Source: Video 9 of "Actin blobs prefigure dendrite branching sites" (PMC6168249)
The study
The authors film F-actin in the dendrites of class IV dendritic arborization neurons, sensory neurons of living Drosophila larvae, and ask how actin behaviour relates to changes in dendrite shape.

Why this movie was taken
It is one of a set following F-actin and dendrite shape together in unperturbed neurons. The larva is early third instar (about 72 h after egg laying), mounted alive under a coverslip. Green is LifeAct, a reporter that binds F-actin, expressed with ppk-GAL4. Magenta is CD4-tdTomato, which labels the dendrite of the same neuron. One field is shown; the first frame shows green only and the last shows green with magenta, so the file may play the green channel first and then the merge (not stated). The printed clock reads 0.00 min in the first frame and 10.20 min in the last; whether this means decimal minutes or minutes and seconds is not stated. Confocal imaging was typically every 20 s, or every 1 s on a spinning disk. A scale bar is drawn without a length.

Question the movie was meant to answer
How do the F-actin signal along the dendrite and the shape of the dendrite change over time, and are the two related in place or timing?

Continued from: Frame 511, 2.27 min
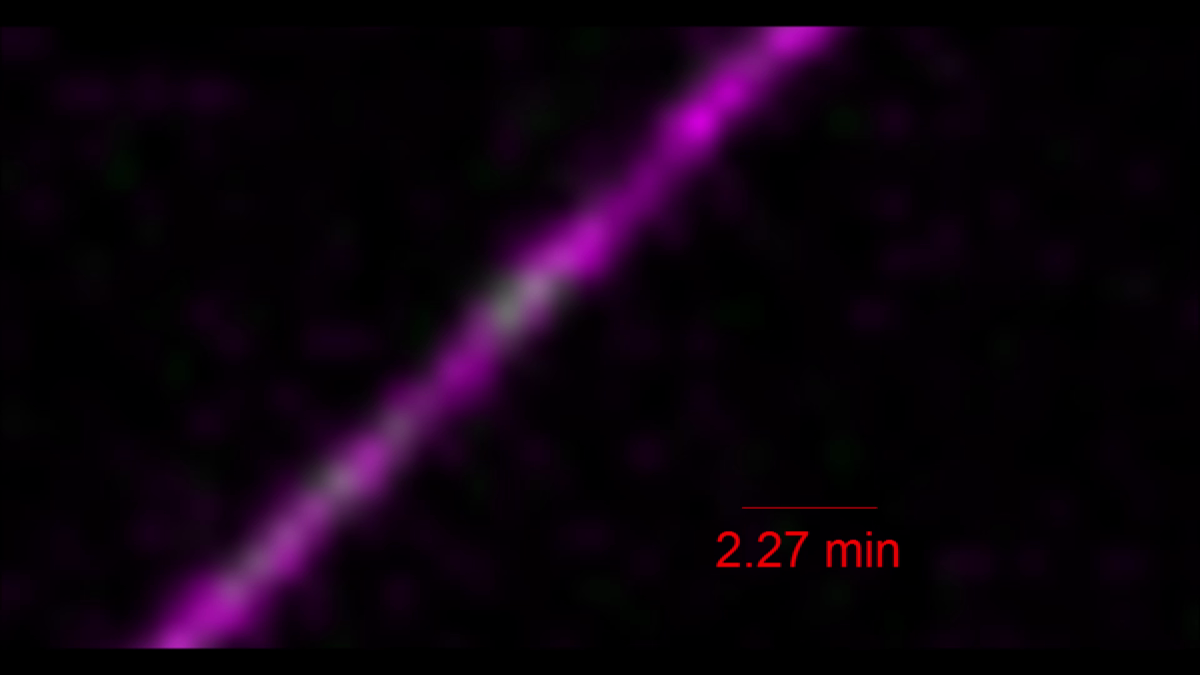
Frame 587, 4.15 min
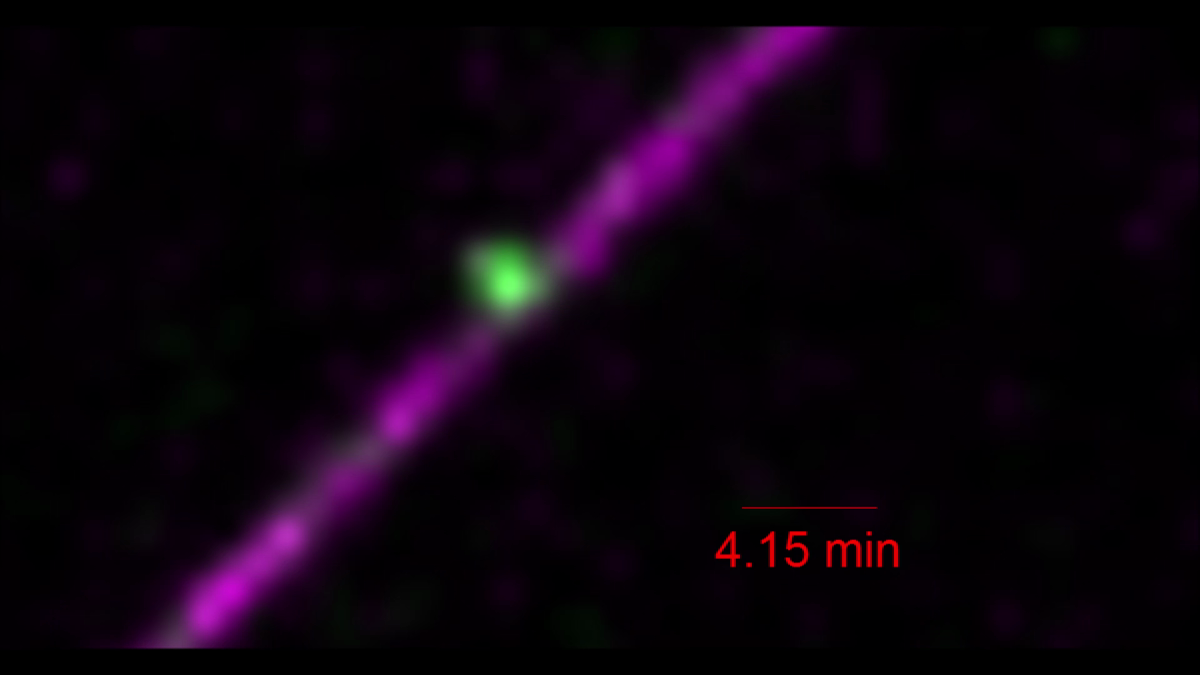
The dendrite holds a modest F-actin patch at the branch site for over two minutes, then adds F-actin rapidly on one side as its membrane bulges there. LifeAct stays elongated along the shaft through 3.40 min, is compact by 3.77 min, and at 4.15 min the site and its bulge hold at least half as much again. A persistent phase followed by a jump within one 23 s interval suggests a burst of filament assembly, though recruitment of existing filaments could add to it. In other class IV neurons LifeAct rises about twofold in the minute before outgrowth (PMC12516318).

Before the bulge, the patch does not lean toward the future outgrowth side beyond the small offset seen along the rest of the shaft, so no polarity can be claimed.

At 4.15 min CD4-tdTomato also projects from the shaft at the same place, as a small bump under and around the LifeAct bulge; at 3.77 min no such bump is clear. Membrane and F-actin therefore bulge within the same interval. The earlier patch came before the shape change, but this final burst cannot be placed before or after the deformation.

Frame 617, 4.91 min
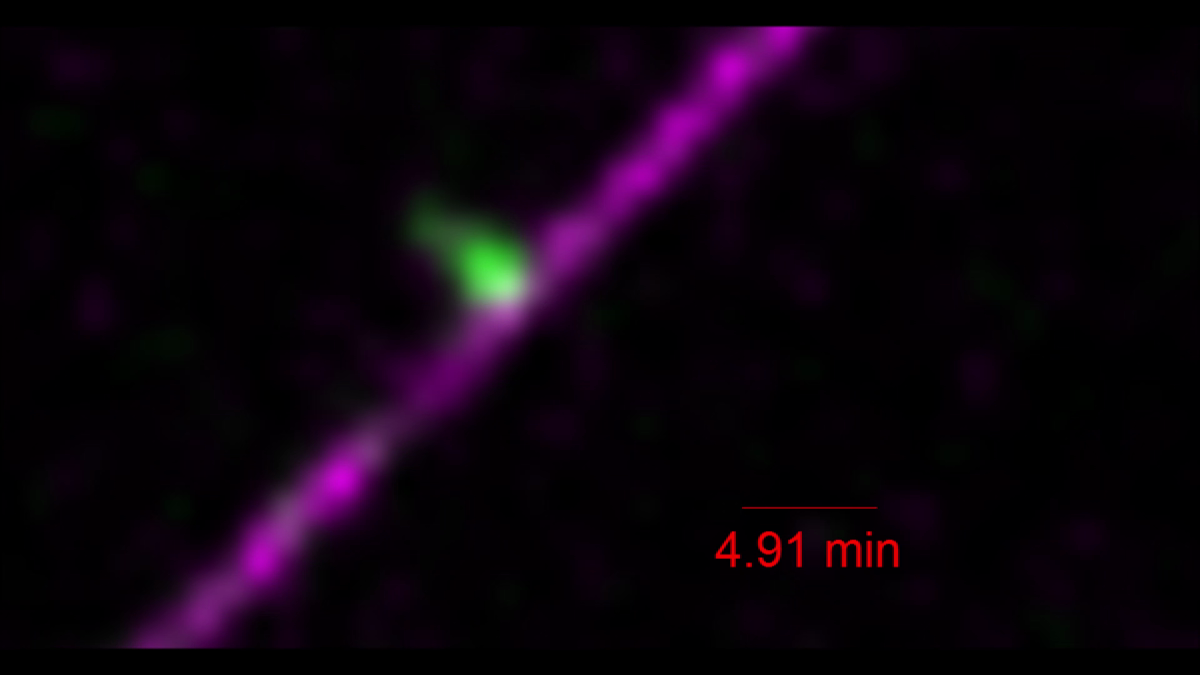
The dendrite pushes its bulge out into a membrane-bound side process, fast at first and then more slowly. By 4.52 min a short process with a brighter tip projects from the shaft, and CD4-tdTomato follows LifeAct from its base to its tip. By 4.91 min the process is only modestly longer; its tip is dimmer in LifeAct, and the membrane label in it is fainter and more diffuse but still present.

The strongest F-actin now fills the broad proximal part of the process, beside the shaft, with CD4-tdTomato overlapping most strongly at its inner edge. Filaments pushing on the membrane, perhaps a branched network at the base, would explain this, although transport of actin from the shaft is also possible.

The local F-actin build-up clearly came before the process, but its final burst and the bulging cannot be ordered at this sampling. The process carries less membrane label than the shaft, as expected for a thin branchlet.

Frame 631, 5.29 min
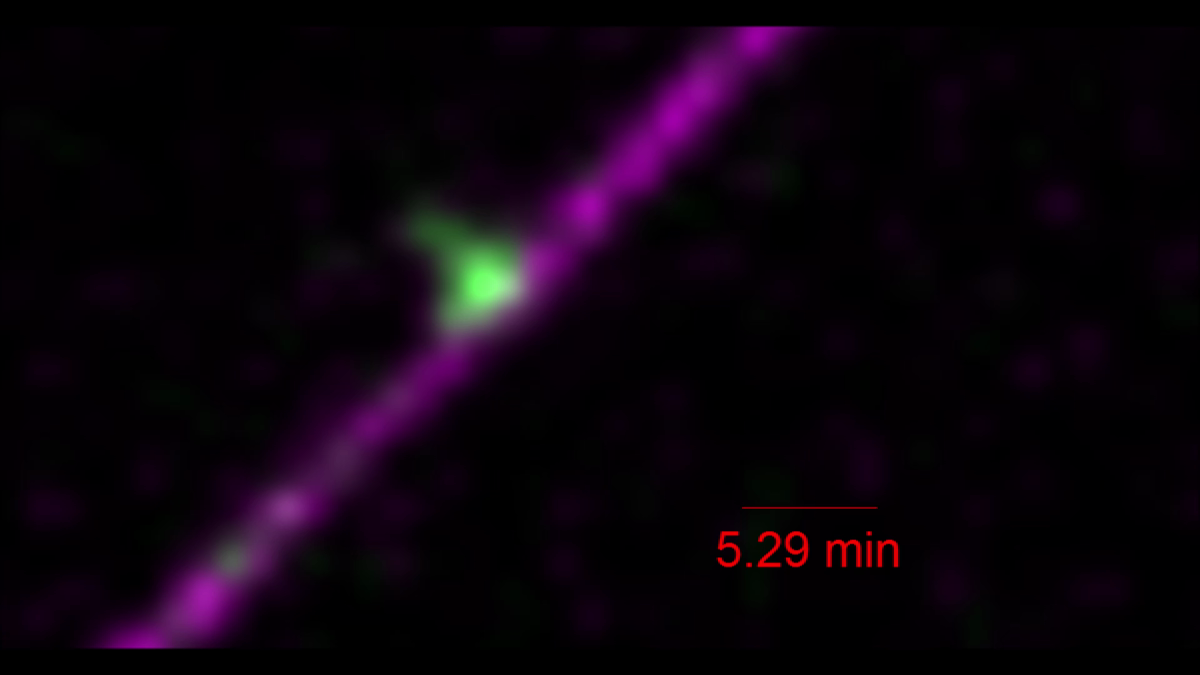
The dendrite concentrates F-actin at the base of the new process while outgrowth stalls. By 5.29 min the base is brighter and has spread along the shaft on one side, giving it a triangular outline, whereas the process beyond it is thinner and dimmer in LifeAct and reaches slightly less far from the shaft than at 4.91 min. That small shortening may be a slight withdrawal or a shift of the shaft. New filaments probably form mainly at the base while those in the process disassemble or draw back toward it. A branched network widening the branch point would fit, but LifeAct cannot distinguish assembly from redistribution.

CD4-tdTomato is faint but present in the process and fans out weakly around its base, so the branchlet is membrane-bound and its root may be broad. The shaft itself is not clearly wider there. Total base F-actin is therefore a poor guide to extension; where filaments assemble and push may matter more.

Farther along the shaft, weak F-actin patches rearrange without protrusions.

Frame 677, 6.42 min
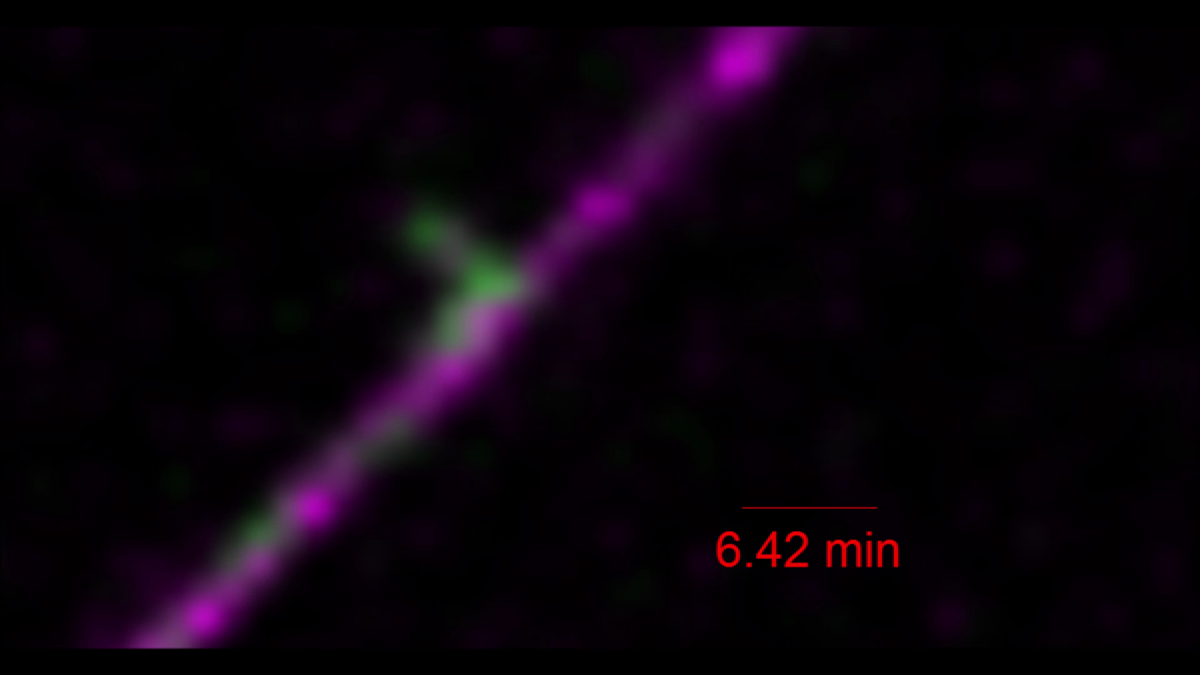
The dendrite dismantles much of its F-actin burst at the branch base within about a minute, yet keeps the process. The base peaks at 5.66 min and dims by 6.04 min just as LifeAct brightens along the process. That order fits filaments or monomers shifting outward, or fresh assembly in the process. By 6.42 min the base has lost about half its signal and the process has dimmed too. The whole branch region, including the adjoining shaft, holds over a quarter less LifeAct than at 5.66 min, so net disassembly probably outweighs spread into the shaft. What remains at the base is close to the level of the patch before outgrowth. In other class IV neurons Arp3 at the base also declines after a branchlet forms (PMC8534399).

The process hardly lengthens even when filled at 6.04 min, so filling it with F-actin is not enough for extension; filaments may need to push at the tip, or membrane tension may resist them.

CD4-tdTomato stays in the process throughout, compact at 5.66 and 6.42 min and more diffuse at 6.04 min, so the membrane-bound branchlet outlasts the burst. The shaft outline does not narrow clearly as LifeAct falls, so much of the base's broad triangular look was F-actin rather than a swollen shaft.

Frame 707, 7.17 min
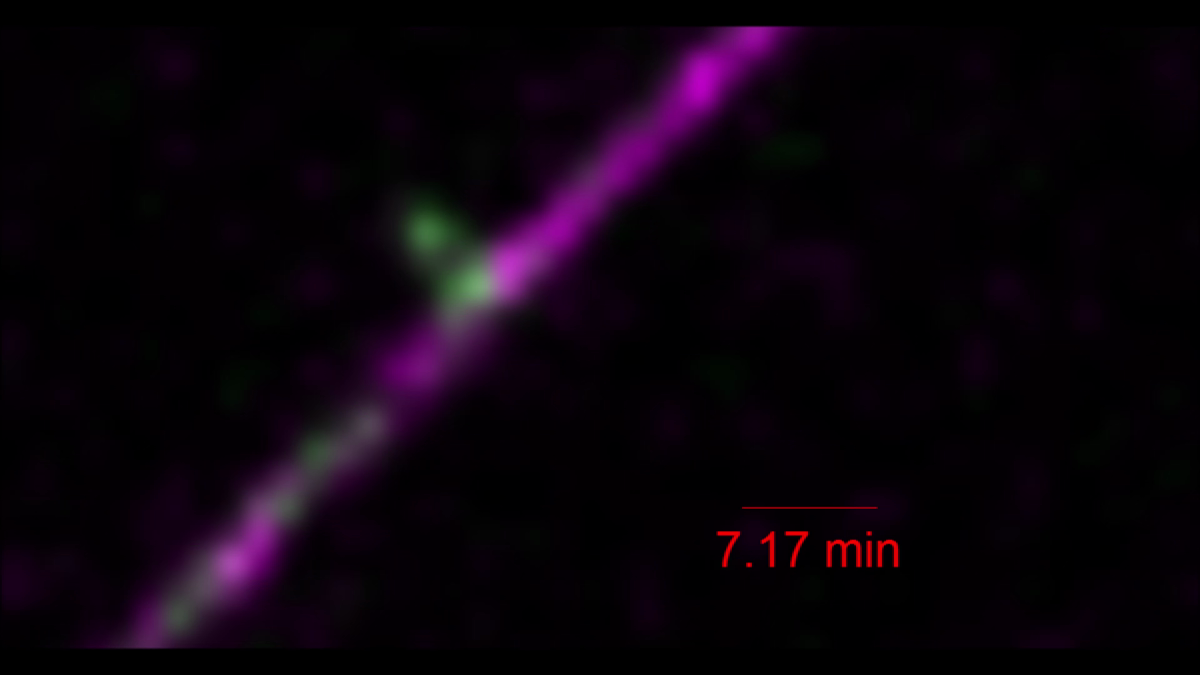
The dendrite holds its side process in a pause, keeping a small F-actin pool at the base and another at the tip. LifeAct in the process is weaker at 6.79 min than during the burst, though still above the typical shaft level, with a faint wisp just beyond the tip that is gone by 7.17 min and may be noise or a brief, failed extension. By 7.17 min the tip is a brighter, compact spot separated from the base by a dimmer stretch, yet the process is no longer. Filaments probably turn over at both ends, which would maintain the branchlet without net growth.

CD4-tdTomato brightens on the shaft right beside the base at 6.79 and 7.17 min. Membrane cargo may be pausing at the branch point, but bright spots come and go all along this shaft, so a link to the branch is a guess. The process carries faint membrane label at both times, gathered at the F-actin-rich tip by 7.17 min, so the branchlet remains intact to its end.

On one side of the branch, the shaft now carries a string of small F-actin patches with no protrusion.

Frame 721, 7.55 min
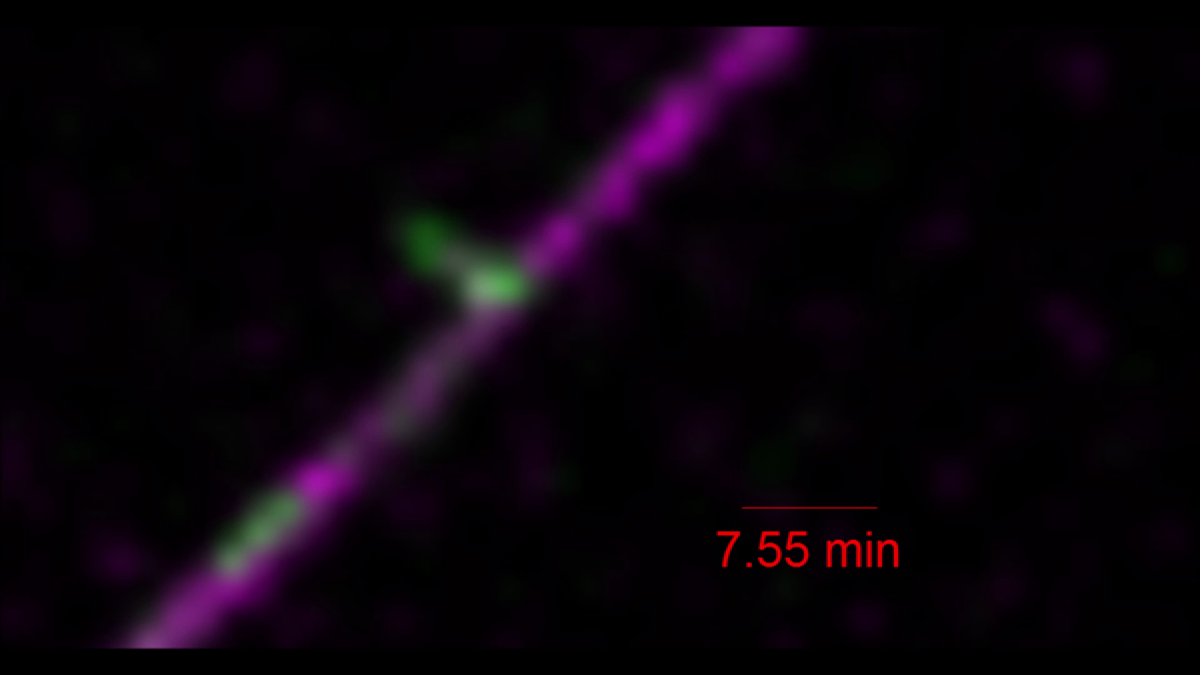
The dendrite reorganises F-actin at the branch point while the side process stays paused. By 7.55 min the base pool, which had trailed along the shaft on one side, is more compact but about as bright as before, and it reaches across much of the shaft's width. Filaments have probably gathered inside the parent dendrite without much net gain. The tip keeps F-actin but is no longer a bright, compact spot, and it is hardly any farther out.

CD4-tdTomato marks the inner half of the process clearly and fades toward the tip, so the branchlet is still membrane-bound, with its label now nearer the base than at 7.17 min. The bright membrane spot beside the base has gone, so any cargo pause there was brief.

Farther along, the string of F-actin patches has given way to one brighter, elongated patch, probably by merging or new assembly. The membrane outline does not bulge there.

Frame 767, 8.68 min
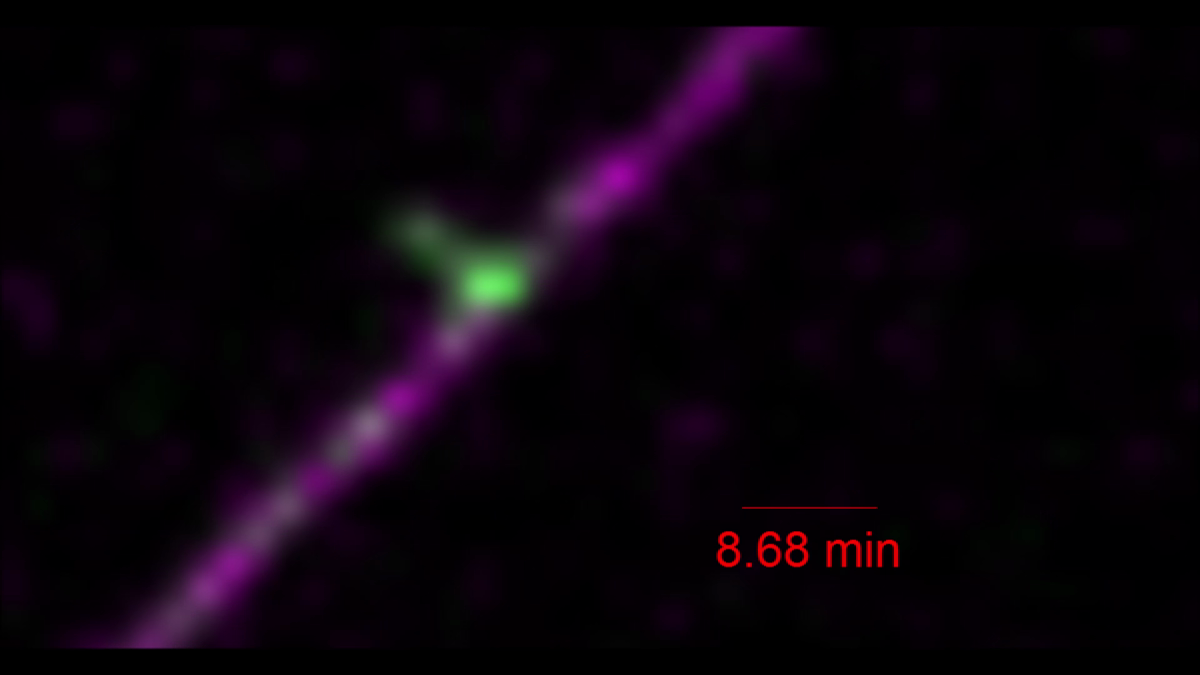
The dendrite starts a second F-actin burst at the branch base, while its side process changes direction and lengthens little, if at all. At 7.92 min the base is slightly dimmer and the process is curved. By 8.30 min the base is far brighter and the outer process is a little fainter and straighter, and at 8.68 min the base is brighter still and compact. Base signal rises by about half within one sampled interval while F-actin in the process and the adjoining shaft does not fall, which points to new assembly more than to filaments drawn back from the process.

This pool lies slightly deeper in the parent shaft than the first burst, which at 4.91 min filled the proximal process. The branchlet flexes, and CD4-tdTomato, diffuse at 8.30 min, follows it to its tip at 8.68 min, so membrane encloses it to its end.

The elongated patch farther along condenses by 7.92 min, then disperses into smaller patches without a lasting bulge.

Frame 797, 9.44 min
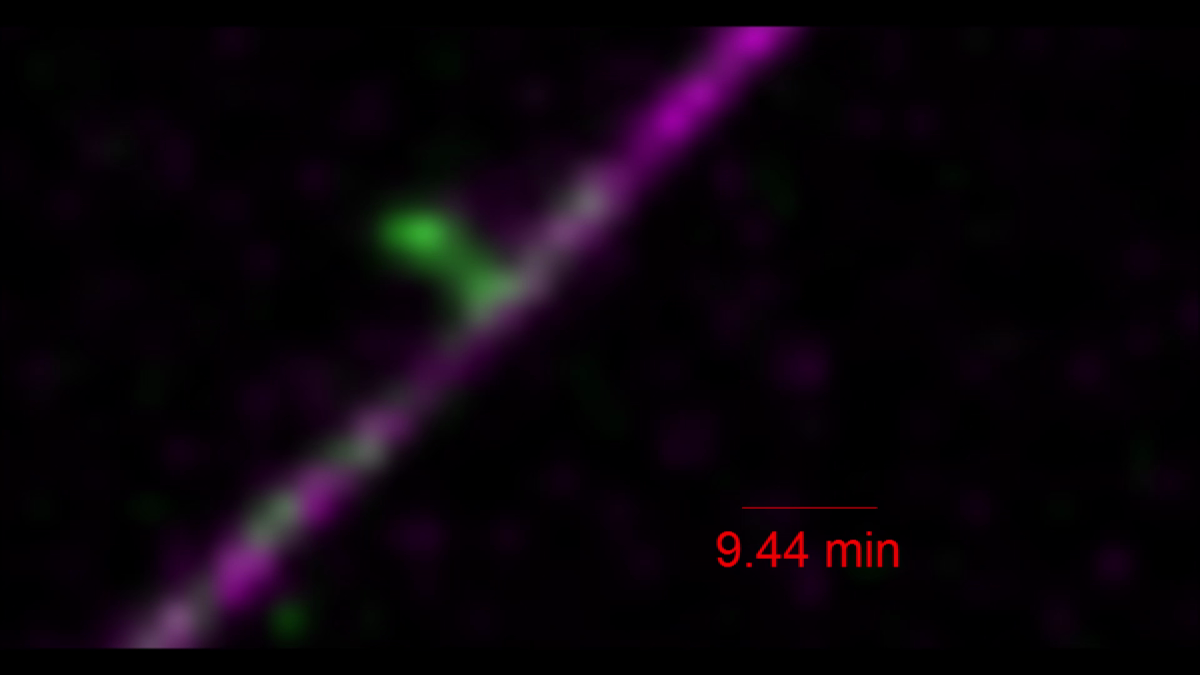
The dendrite extends its side process again while F-actin rises at the tip and then falls at the base. By 9.06 min the process already reaches farther than at 8.68 min, and LifeAct forms a compact tip spot while the base is still bright and the stretch between them is dim. By 9.44 min the base has faded, LifeAct fills the middle of the process, the tip is the brightest site and the process is a little longer again, by roughly an eighth since 8.68 min. Because the tip gains F-actin before the base loses it, and across a dim gap, new assembly at the tip is more likely than an existing filament mass sliding outward. Monomers released at the base could still feed it, since LifeAct does not track them.

The shaft beside the base also gains F-actin, forming an arm that links the base to a patch farther along, so base filaments may have spread that way as well as being disassembled.

CD4-tdTomato marks the middle and outer process at 9.06 min, farther out than at 8.68 min, so the membrane advances with the F-actin. At 9.44 min it is fainter and diffuse, too weak to time the smaller advance.

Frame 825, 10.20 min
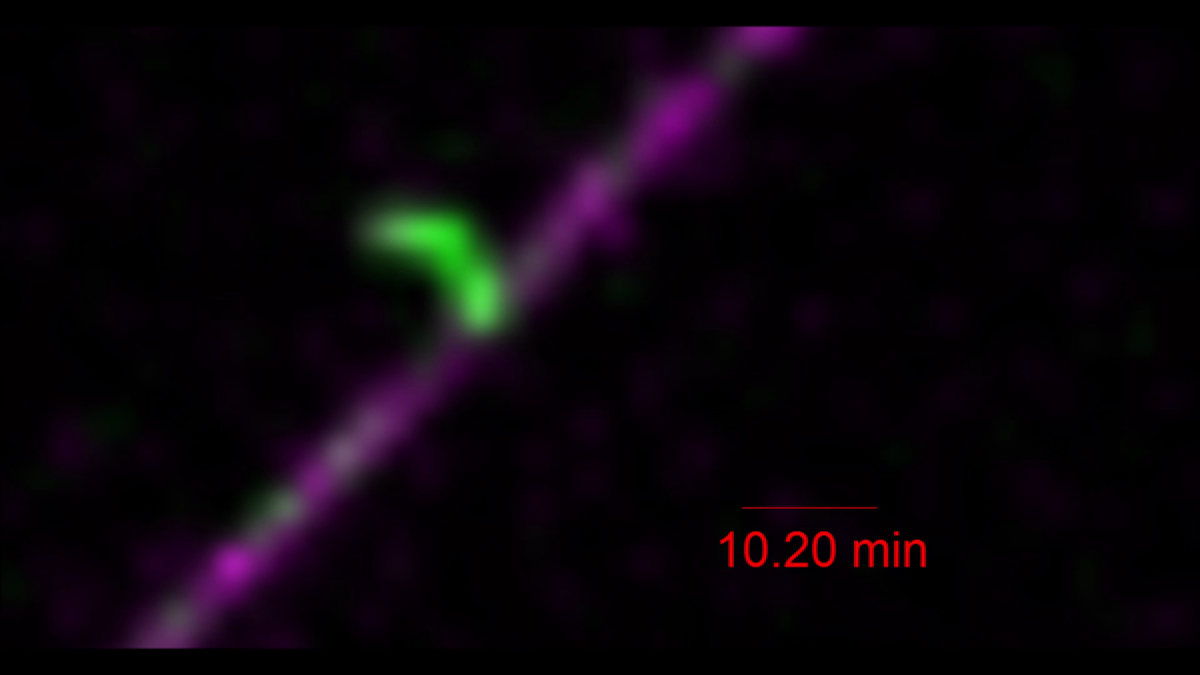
The dendrite refills the whole side process with F-actin, which bows it and extends it modestly. By 9.82 min LifeAct is continuous from base to tip. By 10.20 min it is much brighter, with a compact pool back at the base and the outer part bent along the shaft's direction. The process holds about half as much LifeAct again as at 9.44 min, gained along its length, while the base gains too, so assembly or stabilisation throughout is more likely than a mass passing from base to tip. Growth against a resisting tip could bow it, but so could movement of its surroundings.

The end lies only slightly farther out than at 9.44 min, because most of the recent advance had already happened. CD4-tdTomato marks the outer process clearly at 9.82 min and its bent end at 10.20 min, so membrane encloses the branchlet to its tip; the F-actin-filled middle carries little label.

Farther along, a compact F-actin spot at 9.82 min disperses without a protrusion. Across the movie, local F-actin build-up precedes this branchlet, but such build-up alone does not predict outgrowth.

